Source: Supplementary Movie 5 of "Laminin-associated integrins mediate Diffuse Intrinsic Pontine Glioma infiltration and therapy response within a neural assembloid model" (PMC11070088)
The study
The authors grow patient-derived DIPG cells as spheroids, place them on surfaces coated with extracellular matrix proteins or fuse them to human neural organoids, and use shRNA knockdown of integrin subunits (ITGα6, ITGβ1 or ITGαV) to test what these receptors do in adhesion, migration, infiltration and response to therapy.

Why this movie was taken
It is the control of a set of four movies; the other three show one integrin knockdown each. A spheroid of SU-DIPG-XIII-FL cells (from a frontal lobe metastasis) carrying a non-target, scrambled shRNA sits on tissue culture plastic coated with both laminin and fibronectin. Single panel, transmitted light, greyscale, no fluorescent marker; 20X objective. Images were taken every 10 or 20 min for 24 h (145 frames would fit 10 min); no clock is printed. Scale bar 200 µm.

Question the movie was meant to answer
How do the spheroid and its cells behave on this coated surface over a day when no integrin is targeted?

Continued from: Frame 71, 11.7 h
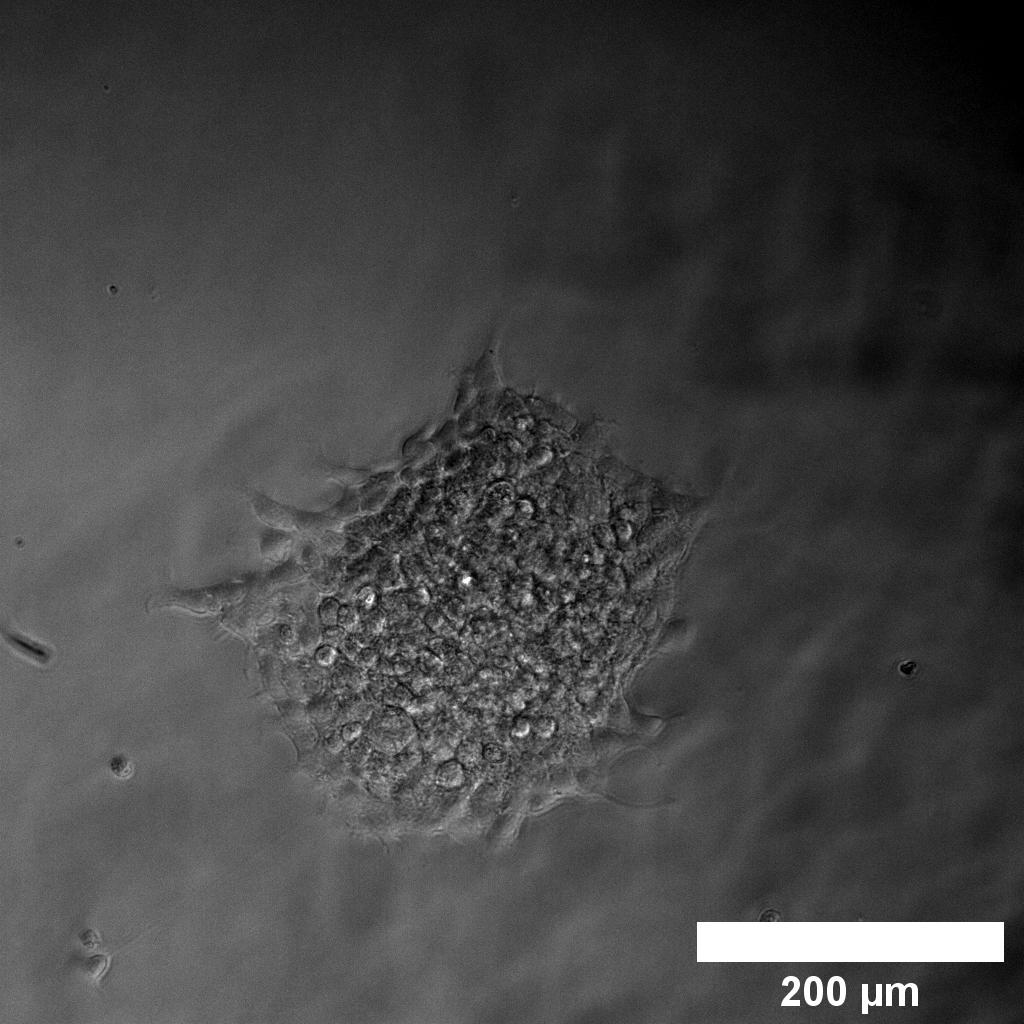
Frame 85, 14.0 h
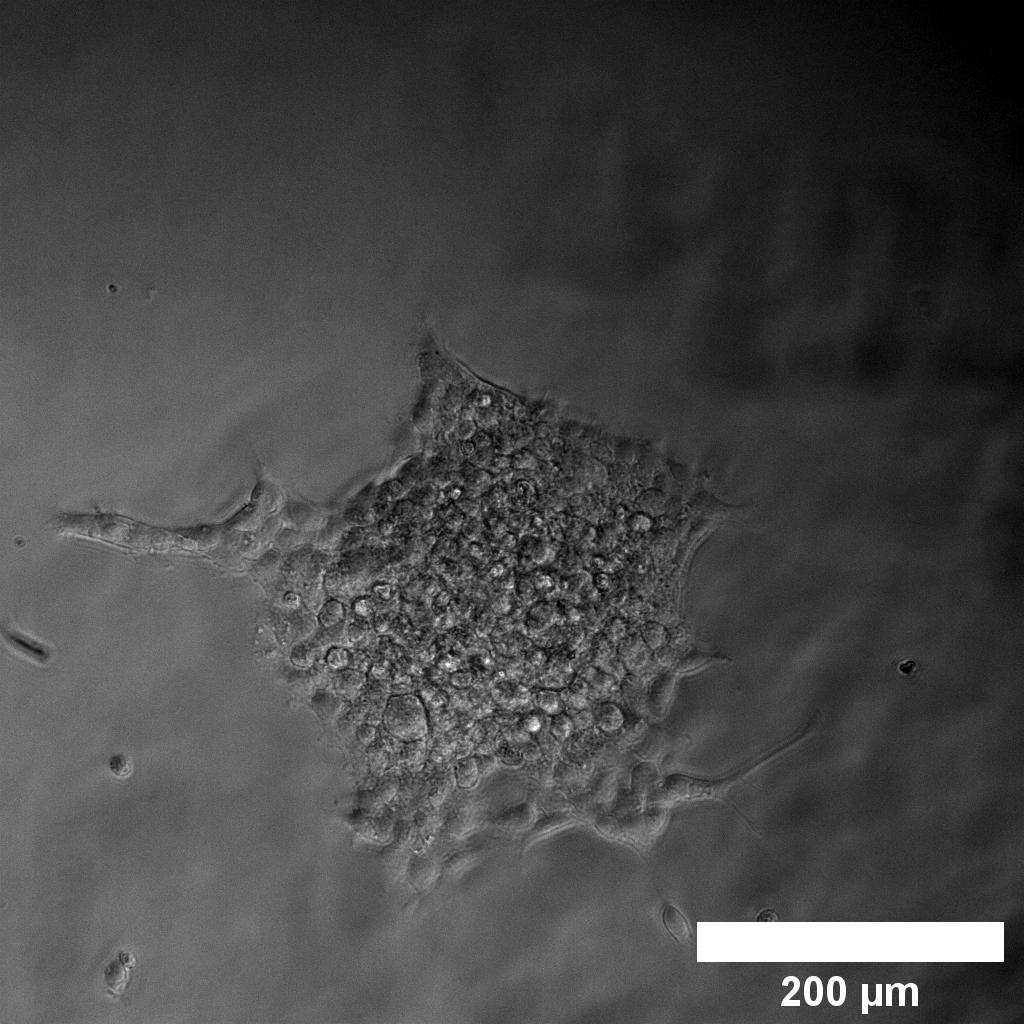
The glioma cells now invade in two ways: as a tethered multicellular strand and as single cells on trailing threads. From 12.8 h the left point and its neighbouring rim cells merge into one arm, whose tip advances about 45 µm between 12.5 and 14.0 h. Several bulges line up along the arm, suggesting cells following a leader that grips the coating while junctions hold the file together. The upper-left stalk beside it rises, then settles back.

At the lower right, a thin process extends first and a soma moves out into its base by 13.2 h, repeating the process-then-body order; the process is now nearly 100 µm long. Beside it, another cell stretches off the lower rim at 13.2 h and narrows its link by 13.7 h. At 14.0 h it is a smooth oval about 50 µm out, with a faint thread still running to the rim, so it is a partial departure.

The lower-left emigrant and its partner stand about 190 µm from the spheroid at 11.8 h with the thread still drawn straight behind them, then swing back to about 130 µm by 12.3 h, after which I can no longer follow the thread. The pull probably spent itself as the thread slackened or broke; afterwards the pair wanders, still apart.

The apex anchor migrates roughly 45 µm leftward, and the margin to its right straightens, consistent with tension between shifting adhesions.

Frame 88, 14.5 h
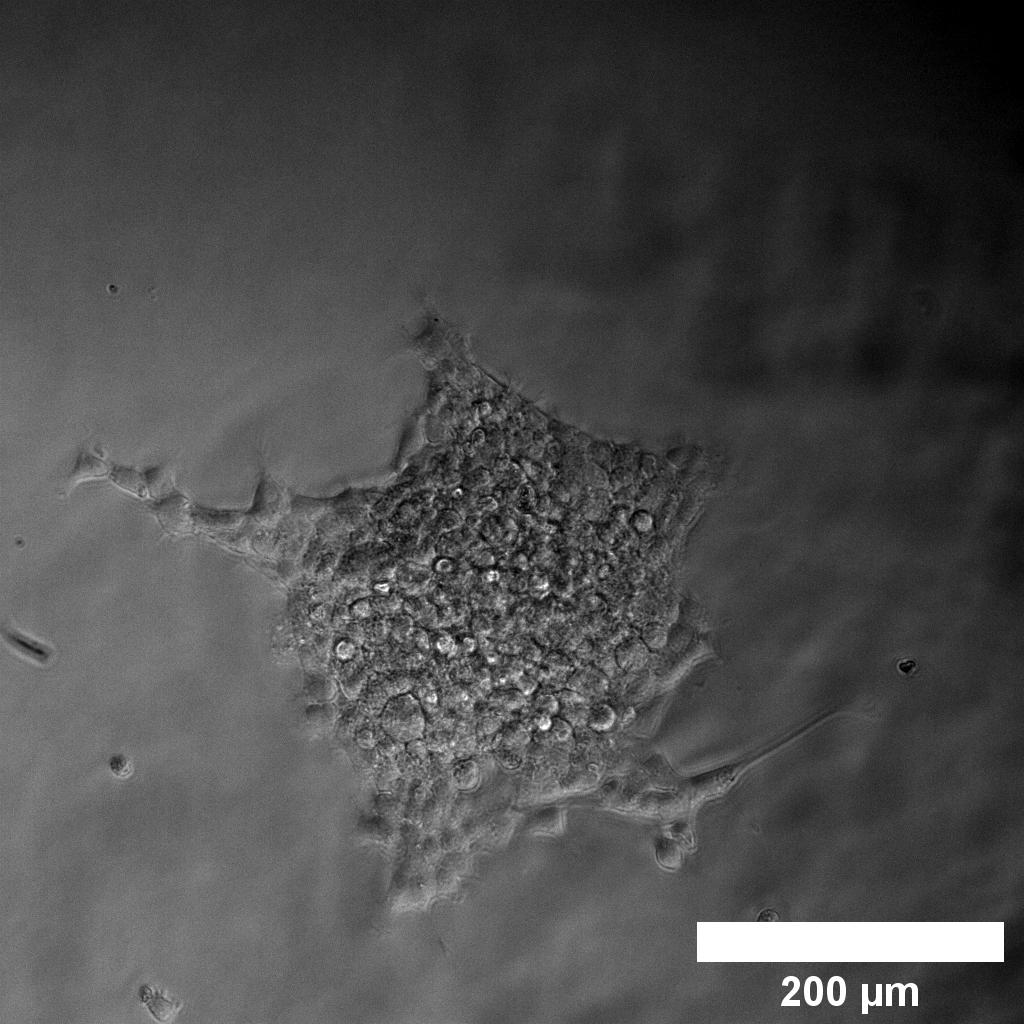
The glioma cells show how reversible departure is: the oval cell below the lower-right rim returns to the spheroid along its thread. It stays out at 14.2 h, at 14.3 h it has rounded into a teardrop with the thread drawn straight between it and the rim, and by 14.5 h it lies rounded against that rim, about 45 µm back. Its front grip probably failed, and contractile pull through the tether brought it home.

The lower-right process beside it keeps its grip, its tip reaching about 30 µm farther as the soma advances behind it, again process first. The left strand partly loses its hold: its tip draws in and swings toward the apex by 14.3 h, then re-extends, and the smooth file becomes a kinked chain of bulging cells. Actomyosin tension probably rounded them as leader adhesions slipped, while cell-cell contacts held.

The lower skirt draws out into a flatter, pointed multicellular sheet, so collective spreading continues.

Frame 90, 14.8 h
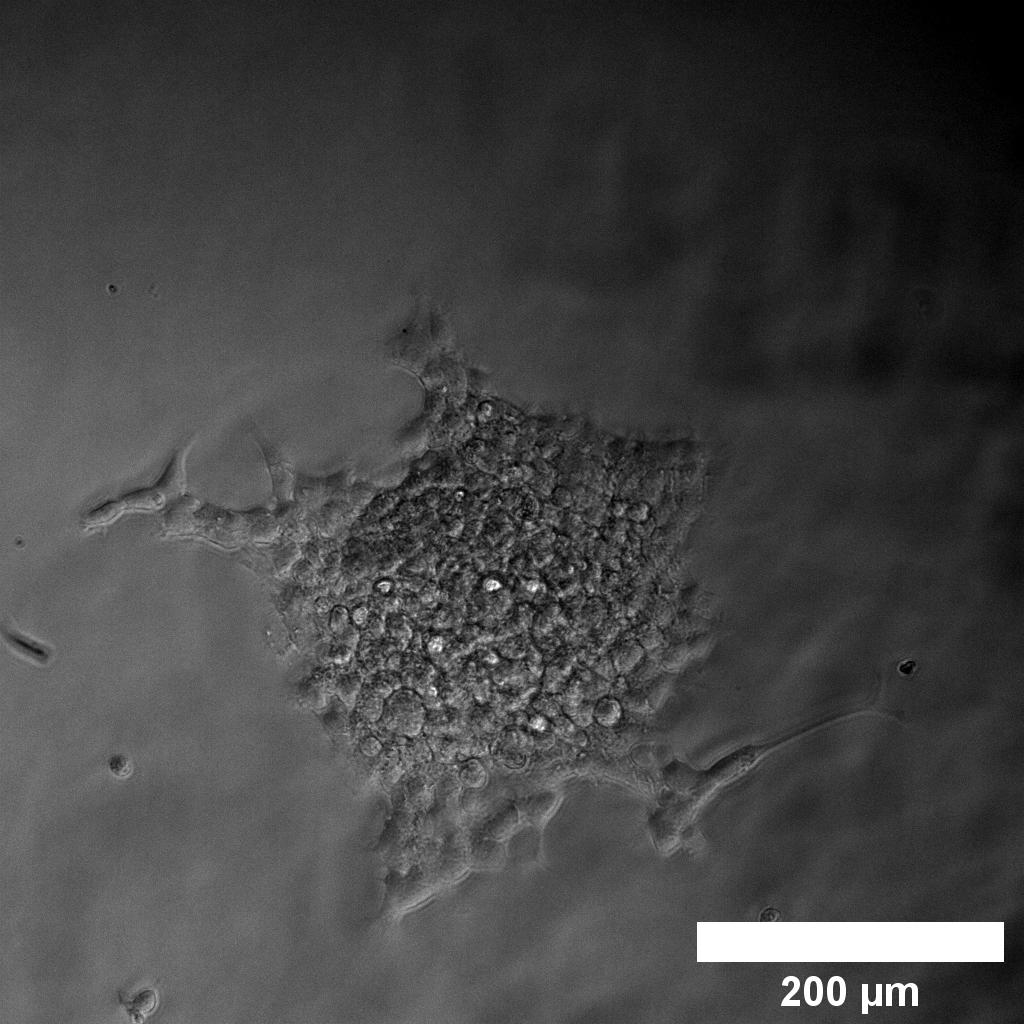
The glioma cells keep both outgrowths anchored while thinning the links behind them, a state that could precede release but has not produced it. At the lower right, the long process has nearly stopped advancing and its tip forks in two by 14.8 h, as actin-driven sampling of the coating would do; its soma creeps outward. The returned cell beside it flattens against the base, so it has regained some grip, while the bridge to the spheroid narrows into a taut, inward-curving strand.

On the left strand, the leader stretches into a spindle by 14.7 h, then swings about 20 µm away from the apex. A side branch persists, and only a narrow junction joins it to the followers. The stalk behind thins into a curved thread, suggesting tension.

The apex fans out about 15 µm leftward on a slimmer neck, and a process on the right rim shortens. Skirt cells extend thin processes, leaving gaps between them, so this sheet is loosening at its edge.

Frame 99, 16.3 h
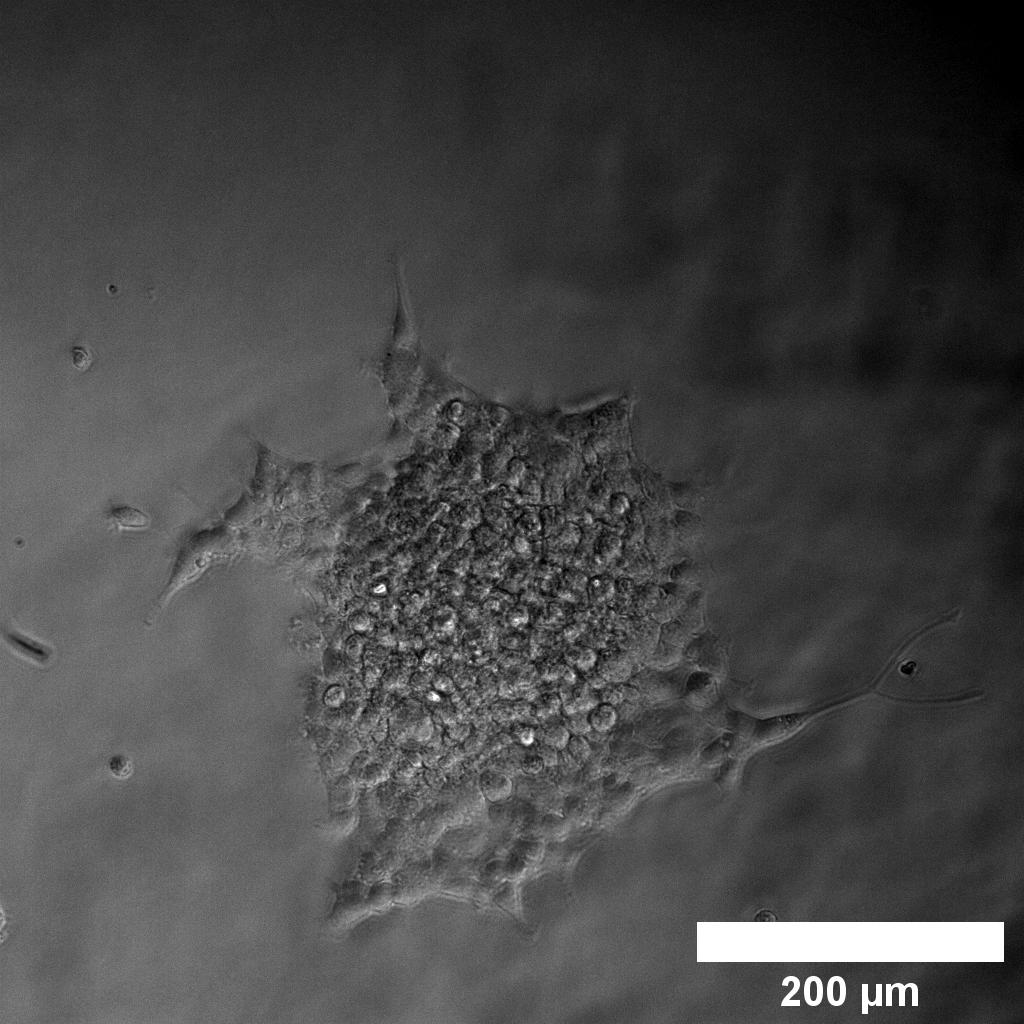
The glioma cells resolve last hour's two thinned links in different ways: one is drawn down to a thread, the other is reinforced. On the left, the strand holds at 15.0 h, its leader narrows to a neck at 15.2 h, and by 15.3 h it is a compact oval about 20 µm beyond the followers, which have drawn back only slightly. The leader has probably lost its broad junction under tension, yet a fine thread still runs between it and the followers, plainest from 15.8 to 16.2 h, so it remains tethered. The followers bunch into a broad lobe, and another edge cell stretches into a pointed spindle, so leadership looks replaceable.

At the lower right, the base merges with the skirt by 15.3 h, widening the narrow bridge into a continuous multicellular margin. The process tip's two forks grow to about 70 µm each while their branch point stays put and the soma advances roughly 35 µm. Neither branch has yet been withdrawn, so both probably grip.

Meanwhile the apex sharpens into a thin process, and the upper-right corner draws in about 50 µm, mostly by 15.7 h, consistent with local adhesion loss.

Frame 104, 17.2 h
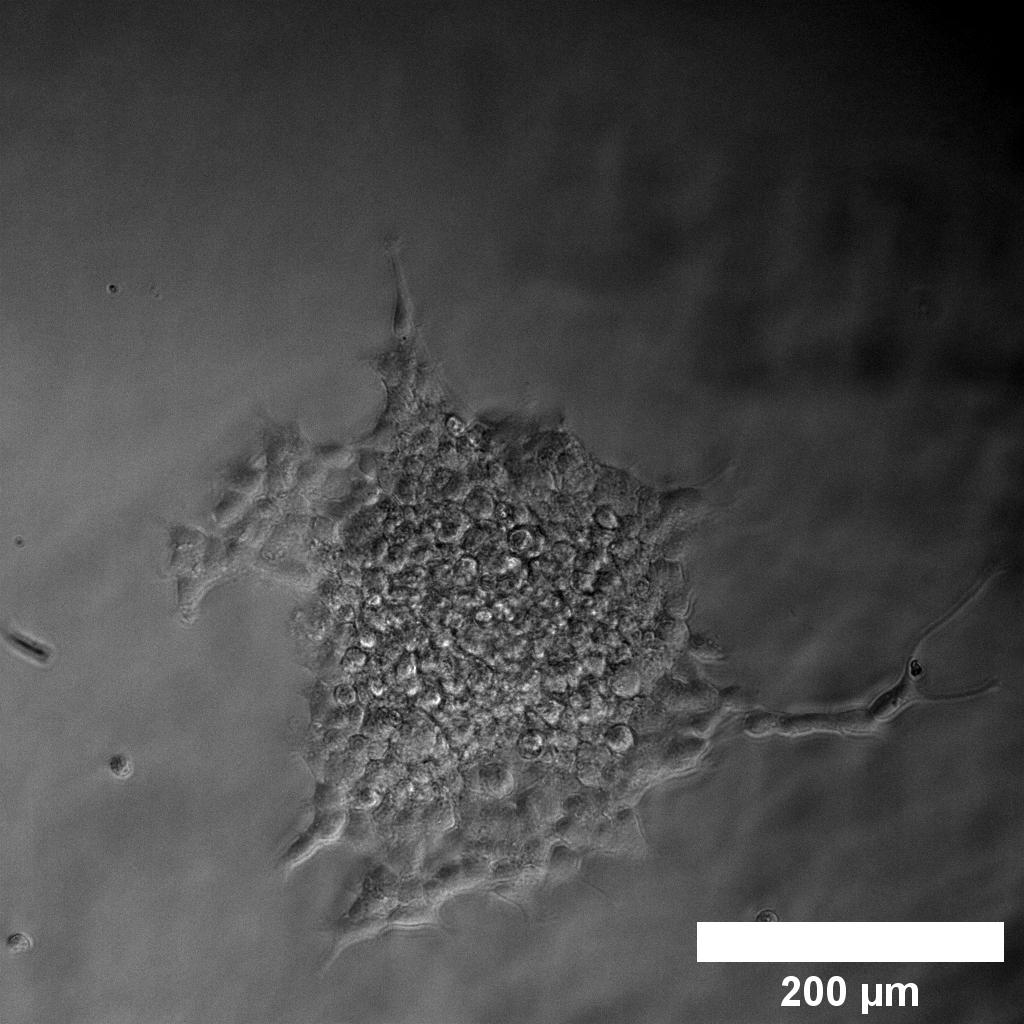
The lower-right outgrowth now moves its cell bodies rather than just its tip, and becomes a file. From 16.7 h a soma advances about 70 µm, reaching the fork by 17.2 h, with an elongated body stretched behind it, probably a second cell following. The upper branch lengthens by about 40 µm while the lower barely grows, so both still grip, but the upper may be becoming the dominant leading edge. A narrow link still ties the file to the rim.

On the left, the leader held by a thread rejoins its followers: the lobe's edge reaches it at 16.5 h and it merges by 16.7 h. The lobe advances to meet it, so spreading as well as tether tension probably closed the gap. The lobe then fans into a loose sheet with blunt tips.

The upper-right corner withdraws another 45 µm, implying lost adhesion, while a process grows from the rim below it. At the lower left, a new tethered spindle extends from 16.7 h, so anchor loss and renewal continue together.

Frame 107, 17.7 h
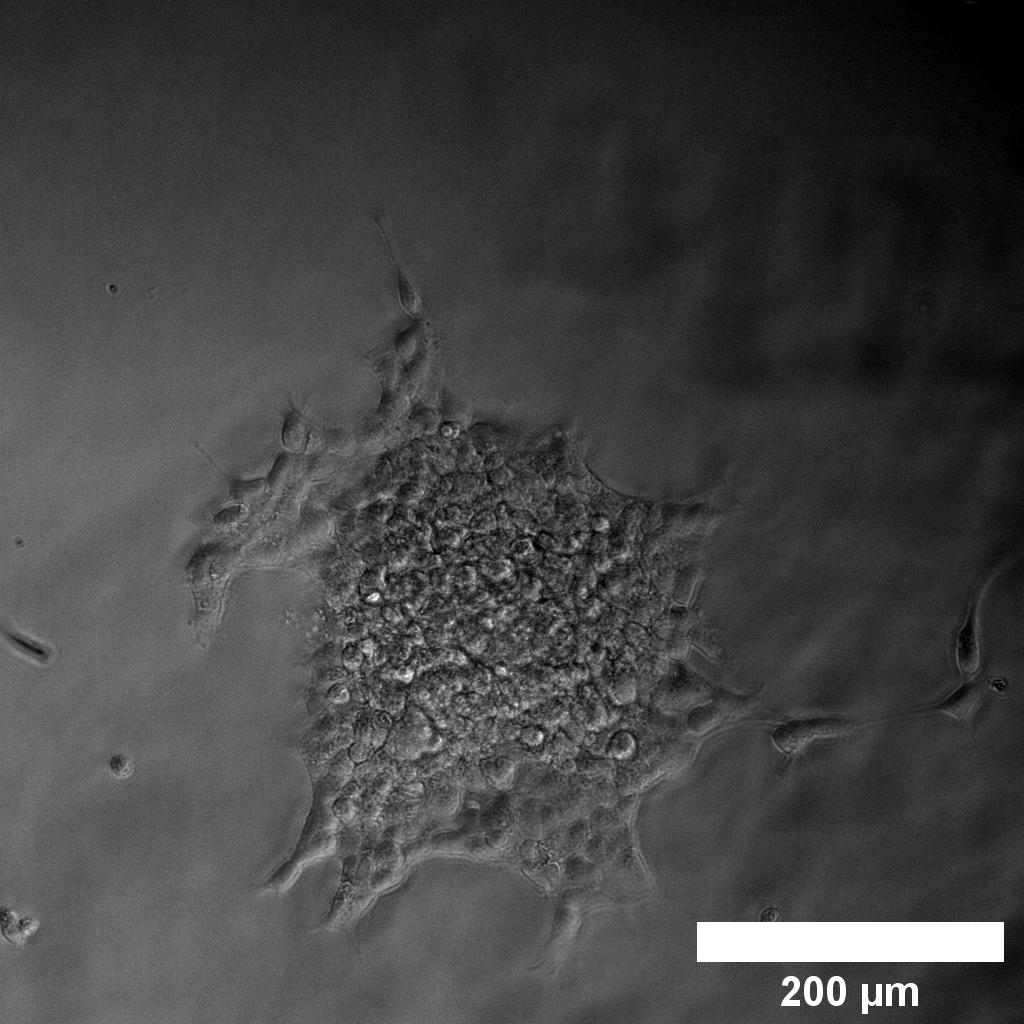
The lower-right file is now moving as a chain of individual glioma cells, and its choice of leading edge looks settled. The leading soma runs about 50 µm outward, mostly after 17.3 h, and turns into the upper branch as a spindle. The lower branch is no longer clearly visible by 17.7 h, which suggests the upper process won the grip. A second cell body sits at the fork and a third lags well behind. Only thin strands join the bodies to each other and to the rim, so contact persists while the cells pull apart.

The apex repeats the process-then-body order: a teardrop soma stands out on its neck as its process extends about 20 µm, though still apparently attached.

Below, the skirt's left point retracts about 25 µm. Its edge becomes a smooth arch, and by 17.7 h a process juts from the other end, absent at 17.5 h. A similar inward curve forms beside the upper-right corner, again suggesting tension between anchors. The left lobe draws in slightly, its cells more distinct.

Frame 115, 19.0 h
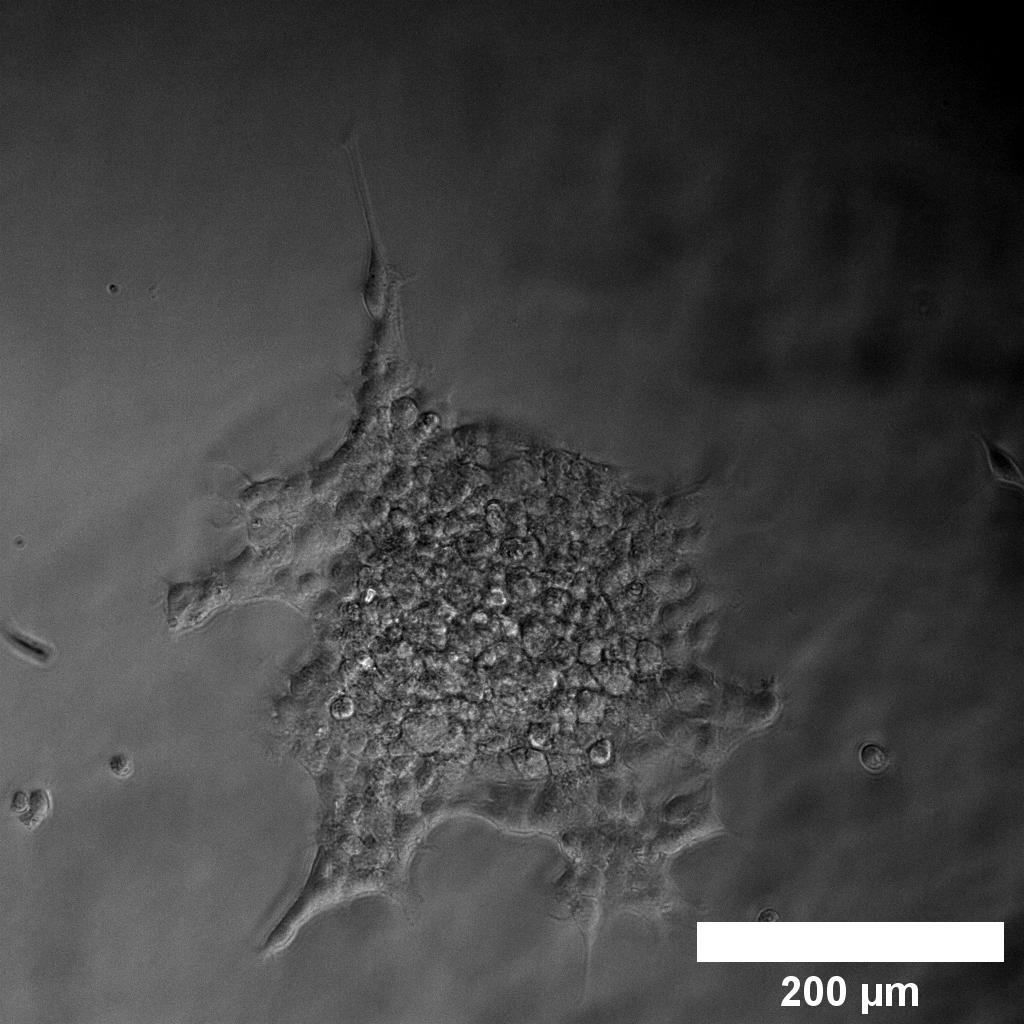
The lower-right chain breaks between its members: the glioma cells in front keep going while the last follower is drawn home. The two leading bodies travel on together at 17.8 h and reach the edge of the field by 18.2 h, drawing the strand behind them into a fine thread. That thread still reaches the follower at 18.3 h, across roughly 140 µm, but is lost by 18.5 h. Meanwhile the follower moves back roughly 35 µm by 18.3 h and becomes a blunt lobe on the rim by 19.0 h. Its front grip probably depended partly on its neighbours.

A rounded cell appears pressed against the follower at 18.0 h, still touches it at 18.2 h and stands apart by 18.3 h, when the follower draws back. It was probably shed from the chain, though a drifting cell that briefly stuck would look similar. Two bodies come back into view at the field edge by 18.7 h, and one elongated cell remains there at 19.0 h, nearly 200 µm from the spheroid with no visible link. These are probably the leaders and the strongest case for escape so far.

The apex tip advances steadily, about 55 µm in all. Cells thicken its neck, and its margin with the left lobe becomes a smooth curve, suggesting tension between anchors. Below, the arch deepens about 25 µm as two left points consolidate into one and skirt cells fill outward at the lower right.

